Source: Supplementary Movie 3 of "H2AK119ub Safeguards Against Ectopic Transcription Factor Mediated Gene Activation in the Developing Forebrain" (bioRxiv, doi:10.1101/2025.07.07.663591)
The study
The authors ask what the histone mark H2AK119ub, deposited by the Polycomb complex PRC1, does during neural development. They compare normal mouse cells with cells carrying Ring1b I53A/I53A, a mutation that makes the PRC1 enzyme RING1B catalytically deficient, in embryos, in primary neural stem cells and in embryonic stem cells (ESCs) differentiated in culture.

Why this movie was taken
It belongs to a set of three movies of live cultures from the ESC differentiation experiment. Feeder-free mouse ESCs (E14TG2a or the mutant line derived from it) were plated on gelatin, without LIF, in neural differentiation medium (N-2 and B27) for up to 14 days without passaging. This is a single greyscale transmitted-light view with no fluorescent marker. The caption gives only the movie number: the genotype (mutant or wild-type control) and exact day are not stated; a late stage, about day 14, is likely. Frame interval, duration and scale are not given; many frames are repeats (about 28 distinct of 67).

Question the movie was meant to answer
What do the cells in this culture look like, and what, if anything, do they do over the clip?

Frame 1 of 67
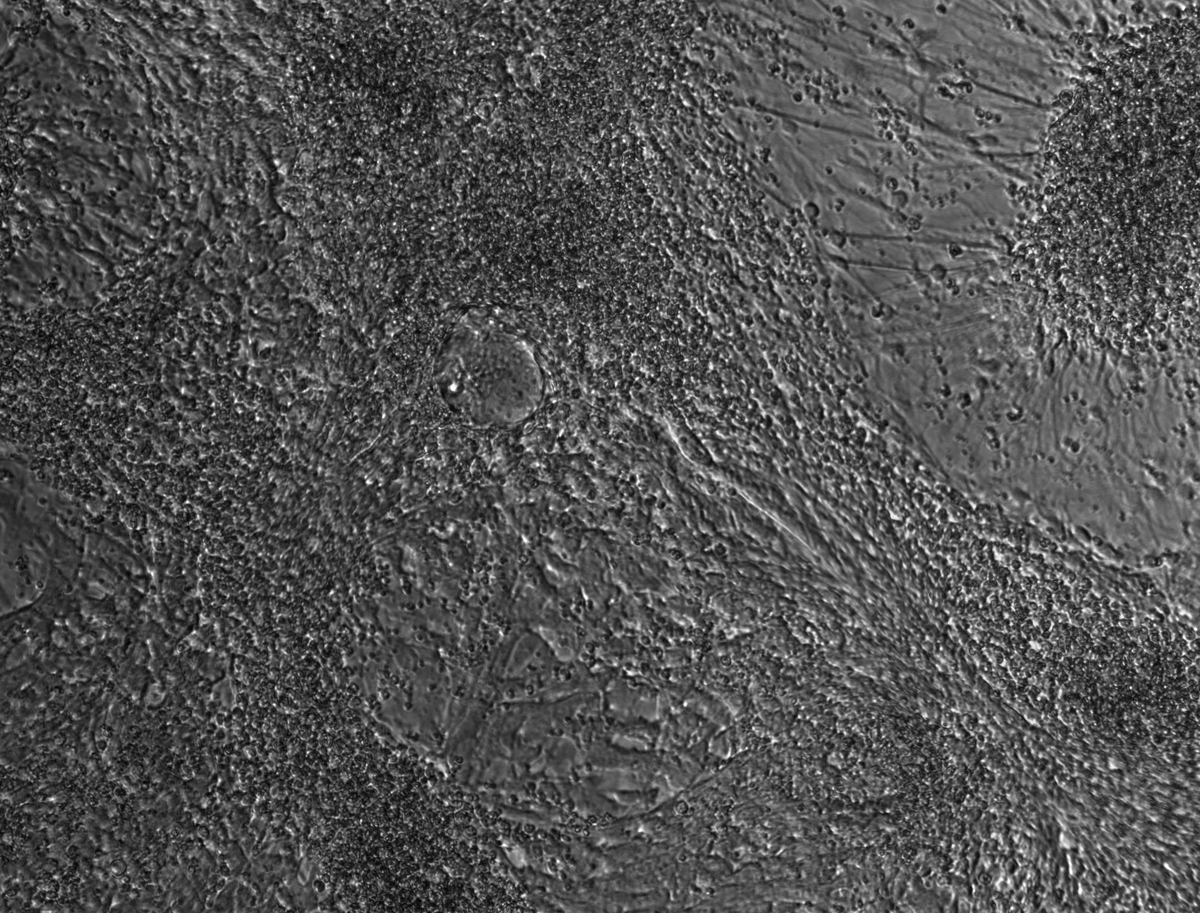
This culture is a late product of mouse ESCs leaving pluripotency. Without LIF, and in N-2/B27 medium lacking strong mesoderm- or endoderm-inducing signals, ESCs are known to turn mostly into neural progenitors, then neurons and glia. PRC1 normally helps keep genes of other lineages silent, partly through the H2AK119ub that RING1B deposits, although in undifferentiated ESCs the I53A mutant still represses most targets (PMC4579347). The experiment asks whether cells with deficient RING1B catalysis still keep to neural fate; this clip's genotype is not stated.

The cells have built a crowded, uneven tissue, as expected after many days without passaging. They pile into dense, granular mounds, where overlapping cells and probably some dead ones scatter the light. Between the mounds, very flat cells spread thinly, with straight fibres or folds running toward one mound, which suggests a sheet under tension. Along the dense tissue, cells look drawn out into parallel streams, either because they are truly elongated or because the tissue is moving while the picture is taken. Beside the central mound, cells surround a smooth, rounded structure, possibly a fluid-filled cyst or a rosette-like lumen.

No clear network of neurites stands out, but shape alone cannot assign fate: the flat cells could be glial, neural crest-like or mesodermal. One frame cannot tell elongation from movement, so later frames must reveal whether any cells migrate, divide or contract.

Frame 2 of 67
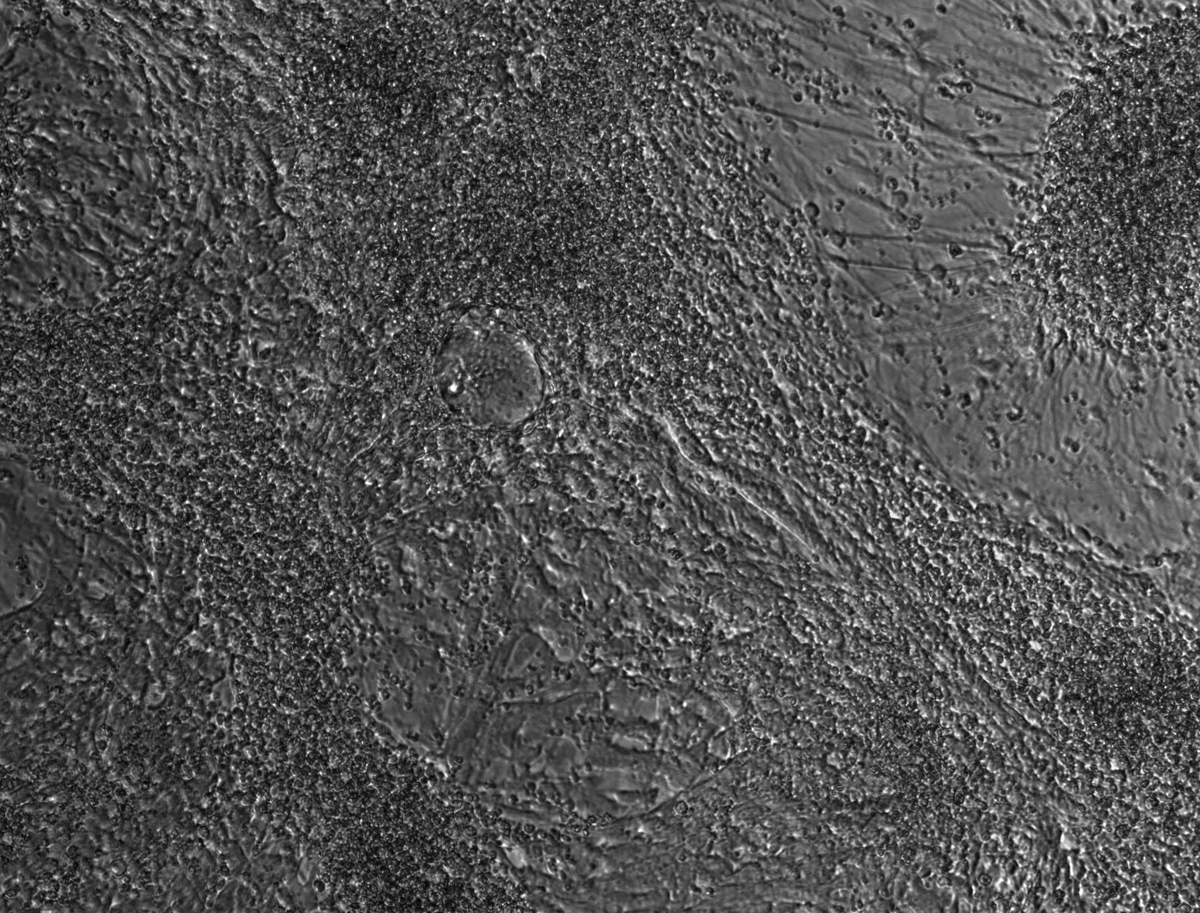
Tissue in several places has probably just moved quickly and come almost to rest. In the previous frame, cells in the stream between the lower mounds looked drawn out along it; now many appear as separate, rounded bodies, displaced slightly along the direction of their streaks. A band left of the cyst and part of the central mound sharpened and shifted too, more weakly, and the cyst's edge moved a little with them. Cells could not reshape together this abruptly, so the streaking was most likely motion blur from tissue shifting during the exposure. The flat sheet and the mound it runs toward hold their places exactly, which argues against a stage jolt and for a force generated within the tissue.

A contraction or its recoil, powered by actin and myosin in coupled, muscle-like cells, would explain such a sudden, shared movement. A small local focus change could add to it, and one event shows neither rhythm nor cell identity. If it repeats, beating muscle becomes the leading idea. I earlier could not tell elongation from movement; only part of the alignment persists here, so both contribute.

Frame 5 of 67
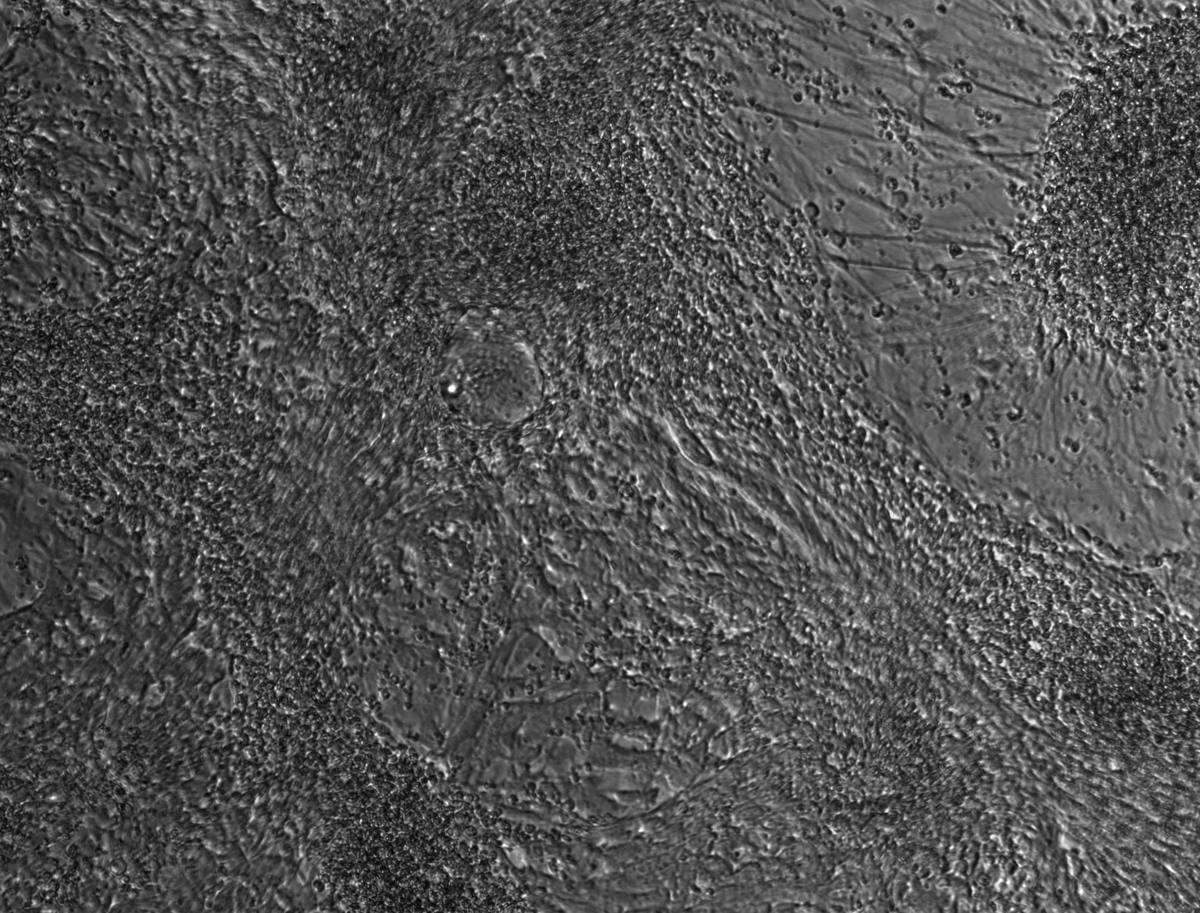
The culture contracts again, and now much more widely: after a quiet pause, the tissue jerks within a single frame step. Cells to the left of and below the cyst, part of the central mound, the lower streams and the thinner tissue on the far left all smear into streaks, which is motion during the exposure. The streaks run in different directions from region to region, while the flat sheet and its neighbouring mound stay sharp. That rules out a stage jolt and makes the focus change I considered earlier unlikely.

So many cells are pulling at nearly the same moment, although the far-left tissue has already shifted most, while the stream at the lower right has hardly left its resting place. Such near-synchrony suggests excitable, muscle-like cells joined electrically, probably by gap junctions, in which a spreading action potential raises calcium and triggers actin-myosin shortening. Heart-like cells fit best, though skeletal muscle remains possible. Much of the moving tissue, including the blurred rim of the cyst, may simply be dragged along. The still sheet is probably uncoupled or firmly anchored.

Two events do not yet establish a rhythm, and muscle here would not by itself reveal the genotype.

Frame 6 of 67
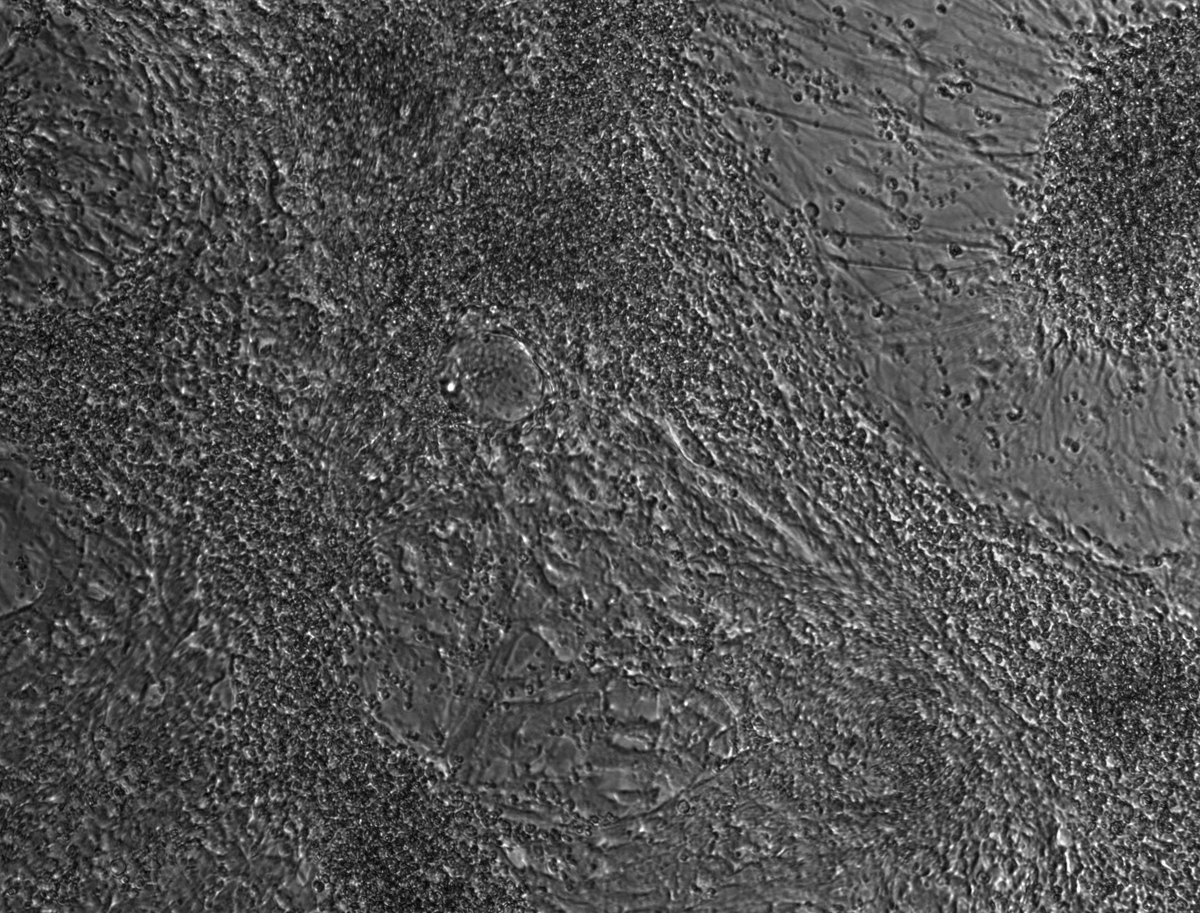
The contraction is now near its peak, with much of the tissue displaced while slowing or reversing. Cells in the stream and mound below the flat sheet, smeared a frame ago, are resolved again as rounded bodies, and so is much of the band left of the cyst, yet neither is back at rest. The band has been carried toward the cyst and central mound, and the lower-right cells have been drawn back along their stream, each by about 5–6% of the cyst's diameter, while cells in the stream nearer the cyst have moved the opposite way, to meet them. Two ends of a stream converging is what shortening between them would produce. Neighbours keep their order, so nothing is migrating.

The cyst is deformed too: its upper-left contour is drawn inward and its bright spot lies almost on the rim, probably because surrounding tissue squeezes or tilts it.

Thinner tissue beside the stream is still moving, in streaks that bend in an arc where the converging flows meet, and the upper central mound keeps a blurred patch. The far-left tissue, meanwhile, has already begun to return. This lag could mean that excitation reaches some cells later, or that softer tissue responds more slowly. Coupled muscle-like cells still fit best, with calcium high and myosin bound to actin, though neither is measured.

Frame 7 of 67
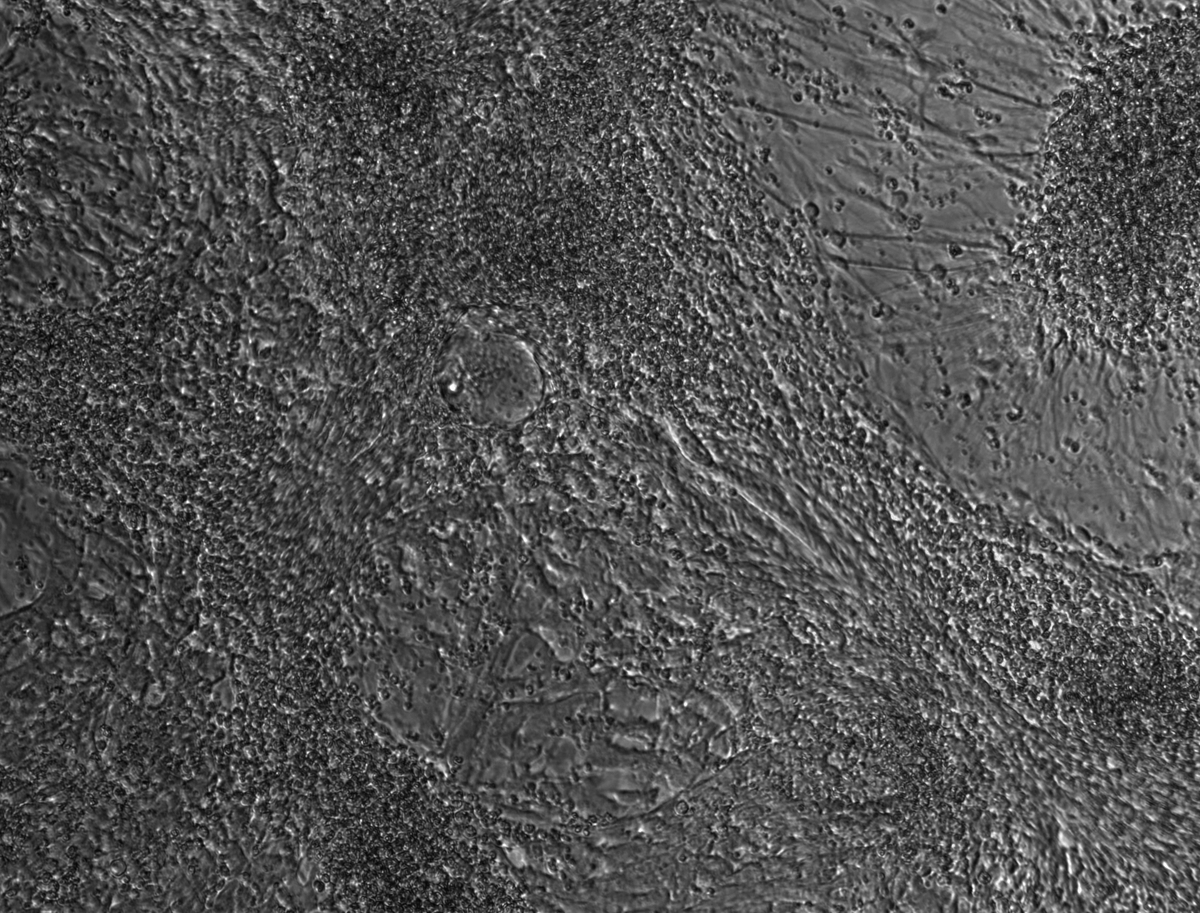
The contraction is letting go across the culture. Cells below and to the left of the cyst, mostly resolved a frame ago, are smeared along one diagonal, and the streams running down from the cyst to the lower mound streak again. This is recoil and not a new pull: the band left of the cyst has travelled back about two thirds of the way to its resting place and the lower-right cells about half way. The blur is therefore tissue springing back, as myosin presumably releases actin while calcium falls and stretched matrix and neighbours restore the shape.

Regions differ in how far they have recovered. The far-left tissue is nearly home, the band is well on its way, and part of the stream between cyst and lower mound is still almost fully displaced. Later excitation on the right or slower recoil there would both explain this order.

The cyst's upper-left rim looks rounder and clearer as the pull eases, though a trace of the drawn-in contour remains, and its bright spot has barely moved, so the wall is deforming around a steadier part. The flat sheet stays still. Repeated motion strengthens the beating-muscle idea, most likely heart-like, without proving it.

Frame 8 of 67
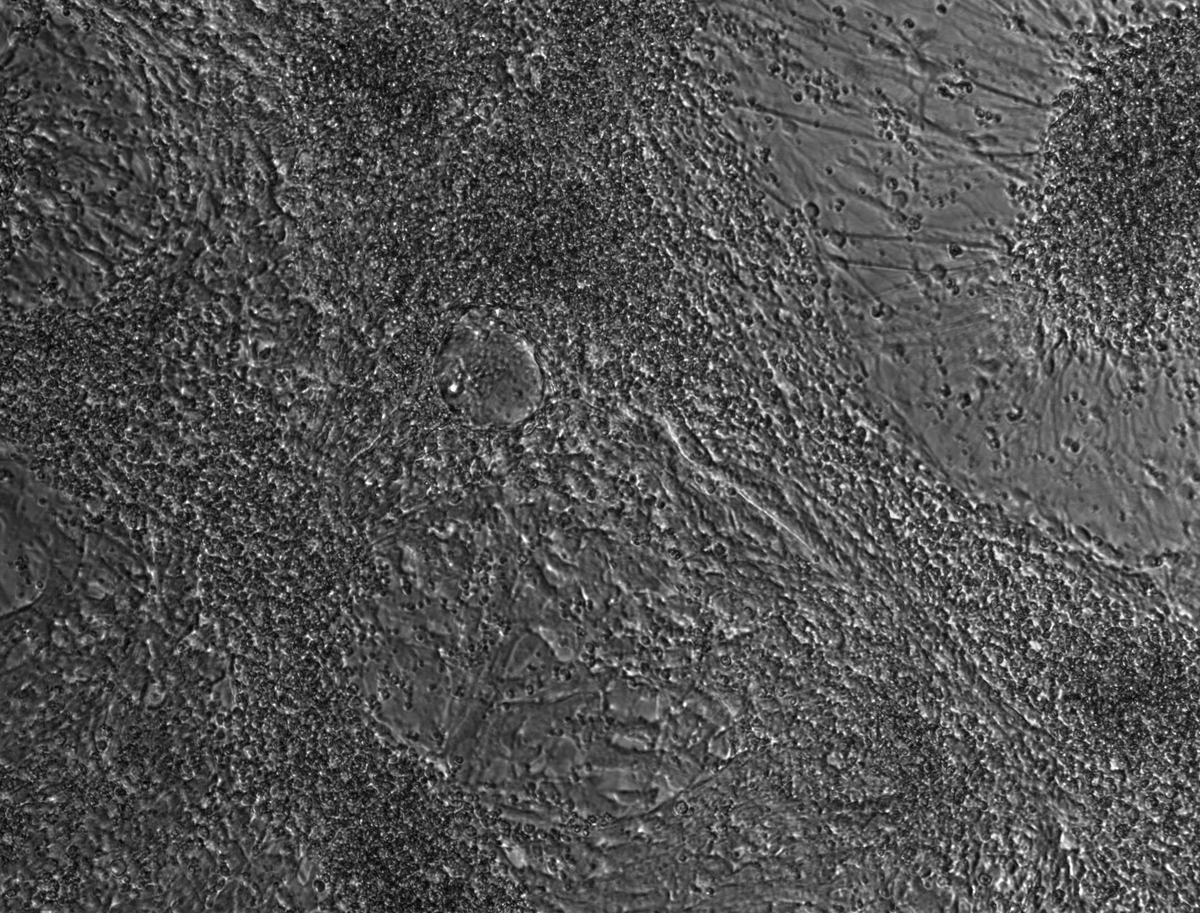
The moving tissue has nearly come to rest, ending a bout of motion that ran across the last three frames examined. Cells below and to the left of the cyst, and those in the streams reaching the lower mound, were smeared a frame ago and are now resolved as separate rounded bodies. They lie within about 1% of the cyst's diameter of where they were before the bout, and the cyst is rounded again, so the tissue deformed elastically and returned without rearranging. The small remaining offset is largest in the lower-right stream, the slowest region to recover.

In muscle, such a recovery follows calcium being pumped back into stores and out of the cell, releasing myosin from actin; here that is inference. Because the cells are back in their resting places, this is relaxation and not a hold at peak shortening. Movement, recovery and now a wide rest fit repeated beating, though one full cycle cannot show that it is rhythmic.

Some thin, parallel strands persist in the stream while its cells are sharp. Part of that alignment is therefore real tissue organisation, perhaps elongated cells or matrix that guides the pull, and not only motion blur.

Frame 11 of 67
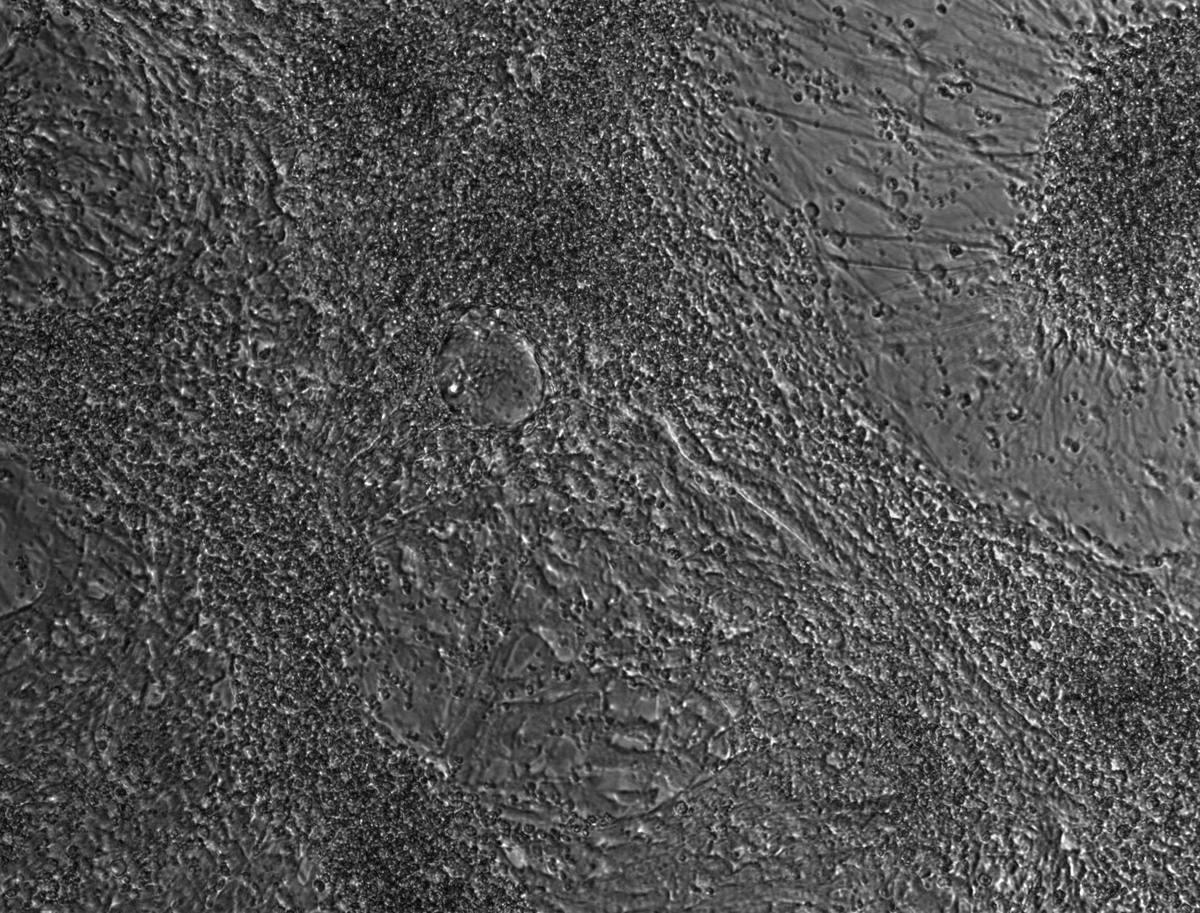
The tissue stays at rest through this interval. Cells in the stream below the flat sheet remain individually resolved, the bright cell there keeps the same place and neighbours, and neither the cyst nor the central mound shifts appreciably. The small offset left in the lower-right stream has disappeared, so relaxation is complete. The fine grain differs between these frames, so they are separate exposures and the quiet is real: about three frame steps of it so far, in unknown seconds.

A pause across the whole culture after a bout of movement fits the quiet phase of beating muscle. If these are heart-like cells, calcium would now be low and the membrane recovering before the next action potential, though the frames measure neither. The stillness also shows that the earlier movement was episodic, unlike steady crawling or drift. Whether the same regions move again, and in the same order, will test for a shared pacemaker.

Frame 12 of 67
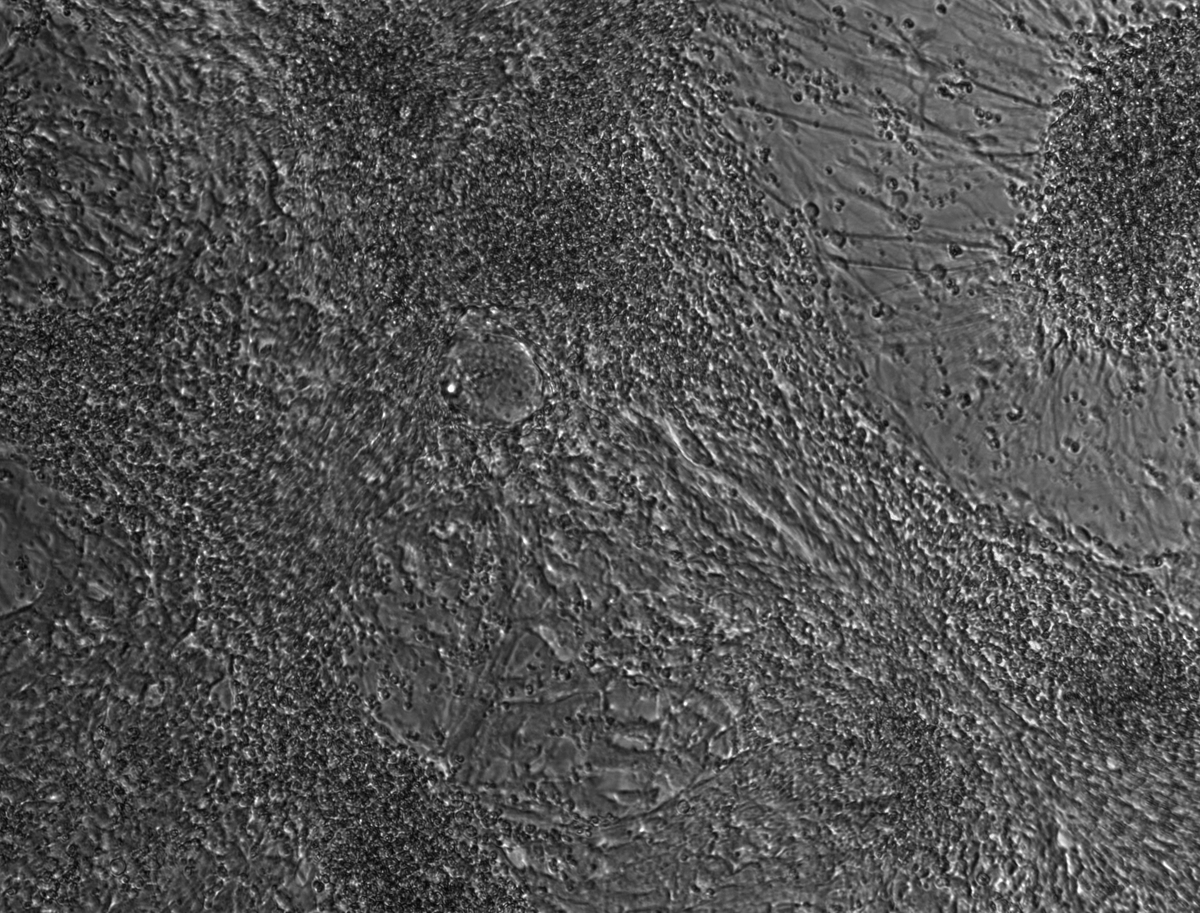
The tissue contracts again after its rest, and largely where it moved before. Cells to the left of and below the cyst smear along one diagonal, while those in the stream to its right smear along the opposite one, with fainter streaking in the upper central mound. The flat sheet and its neighbouring mound stay still. The band left of the cyst is again on its way toward the cyst and central mound, a little over half as far as at the last peak, and the lower-right cells about two thirds, so the camera has caught shortening in progress. The thin tissue on the far left has already reached its fullest displacement, ahead of both.

Recruitment of the same regions, in the same directions, fits a stable, coupled network of contractile cells, probably heart-like, in which each new action potential releases calcium and re-engages myosin with actin. It makes random twitching or a one-off mechanical disturbance unlikely.

The cyst is deformed as in the first bout. Its upper-left contour draws inward, and its bright spot lies almost on the left rim, although it has barely moved. Surrounding tissue is probably squeezing or tilting the cyst, with no sign that the cyst itself contracts. Neither a pacemaker site nor a regular interval can yet be established.

